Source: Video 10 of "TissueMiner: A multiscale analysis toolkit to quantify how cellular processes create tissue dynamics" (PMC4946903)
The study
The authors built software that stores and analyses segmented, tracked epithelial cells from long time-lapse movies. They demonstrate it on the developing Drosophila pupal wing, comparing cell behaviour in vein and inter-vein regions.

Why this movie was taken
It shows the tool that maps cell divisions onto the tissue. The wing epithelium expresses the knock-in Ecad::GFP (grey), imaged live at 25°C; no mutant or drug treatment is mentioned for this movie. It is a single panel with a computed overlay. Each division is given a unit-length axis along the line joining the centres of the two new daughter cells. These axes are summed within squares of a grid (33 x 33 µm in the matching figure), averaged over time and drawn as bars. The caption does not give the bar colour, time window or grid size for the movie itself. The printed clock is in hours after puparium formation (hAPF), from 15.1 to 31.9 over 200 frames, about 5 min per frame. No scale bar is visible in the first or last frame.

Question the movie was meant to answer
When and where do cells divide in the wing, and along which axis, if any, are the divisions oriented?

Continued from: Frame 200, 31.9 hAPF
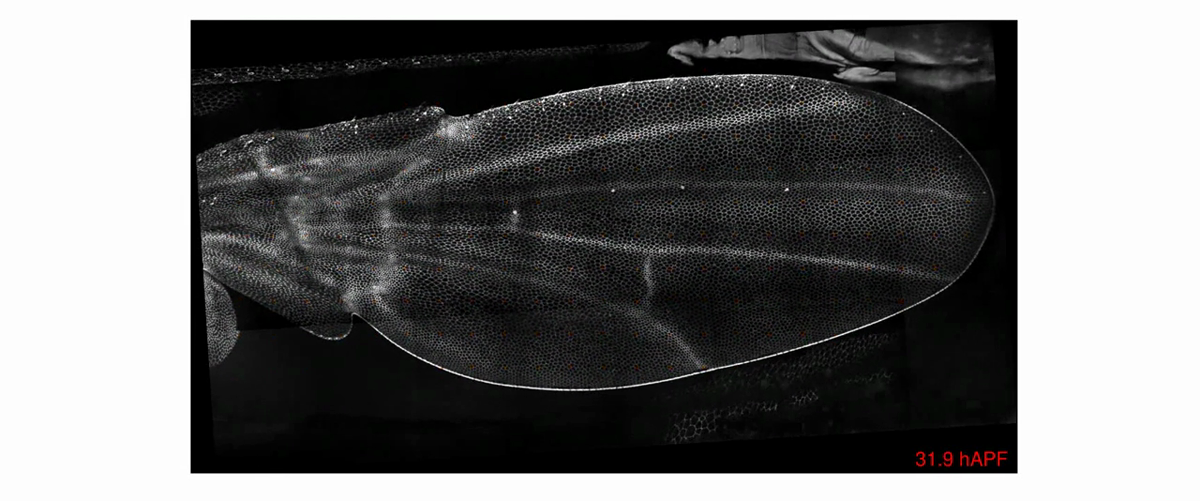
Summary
The wing is an epithelium, its cells outlined by Ecad::GFP, that divides while the hinge contracts and probably pulls the blade against a nearly fixed tip. At the start the hinge fills almost the proximal half of the visible sheet. At about 15.5 hAPF divisions are widespread with mixed axes, strongest in the hinge's posterior corner. By 17.4-18.9 net axes fade across most of the hinge, where smaller, more uniform cells suggest completed divisions, while blade axes strengthen. Hingeward drift of the L3 sensilla is clear by 17.4, and by 19.3-20.2 blade axes lie mostly proximal-distal. A second round, traced in the same wing's lineages, then runs along L3 and in the posterior mid-blade (about 20-22), retreats hingeward along the posterior edge and fades by 24.9; scattered axes continue in the hinge.

Vein L4 sharpens from about 21 and the other veins by 23.8, as bands of crowded junctions, consistent with apical constriction. Between the L4 sensillum and the tip, the blade lengthens by about 55% over the movie, mostly before 25.9 and hardly after 30.6; the hinge between its own sensillum and the blade border shortens by about 40%. In maps of the same wing, blade cells elongate along proximal-distal until about 22 hAPF while neighbour exchanges oppose the stretch; from about 21.4 the exchanges turn proximal-distal, and cells then relax their shape. Rearrangement, not cell elongation, therefore carries most of the late lengthening, as in other wild-type wings (PMC4574473).

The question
Largely answered for when and where. The 17.4, 21.8 and 25.9 hAPF frames show net division axes shifting from hinge to blade, then concentrating in the posterior blade, and almost vanishing from the blade by about 25. Orientation changes with time: mixed at 17.4, largely proximal-distal at 19.3-20.2, and nearly parallel to the margin in the late posterior group (21.8-23.8).

The axes combine number with alignment, so a short one may mean few divisions or many that cancel. Late hinge axes may include tracking errors. Each map pools about 50 minutes or more, which blurs onset and end and explains why no axes are drawn in the first and last frames. The cause of alignment remains untested.

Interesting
1. Stretching seems to move proximally. From 15.1 to 21.8, the region between the last L3 sensillum and the tip lengthens by half, the L4-L3 gap by less than a tenth; afterwards the proximal gap lengthens more. Published measurements likewise find tissue shear fading distally first (PMC4574473). The distal blade may yield first, perhaps helped by aligned divisions. Fairly sure of the pattern, unsure of the cause; three-dimensional curvature could distort distances. Test: map strain by region, with division blocked.

2. The late posterior group is mostly cells dividing a second time, progressing hingeward with axes following the margin. A regional cue could permit a second cycle there, while local shape or tension orients it. Fairly sure of the pattern, unsure of the cause. Test: image a FUCCI reporter, measure pre-mitotic shape, and cut tissue or its matrix attachments by laser.

3. Vein L4 begins to sharpen at about 21 hAPF, while intervein cells still divide, but after most vein cells in the same wing were born (by 20). Local cell-cycle exit may permit apical constriction, or both may follow a common clock. Low confidence; this is only order in time. Test: prolong cycling in vein cells while tracking apical area and myosin.

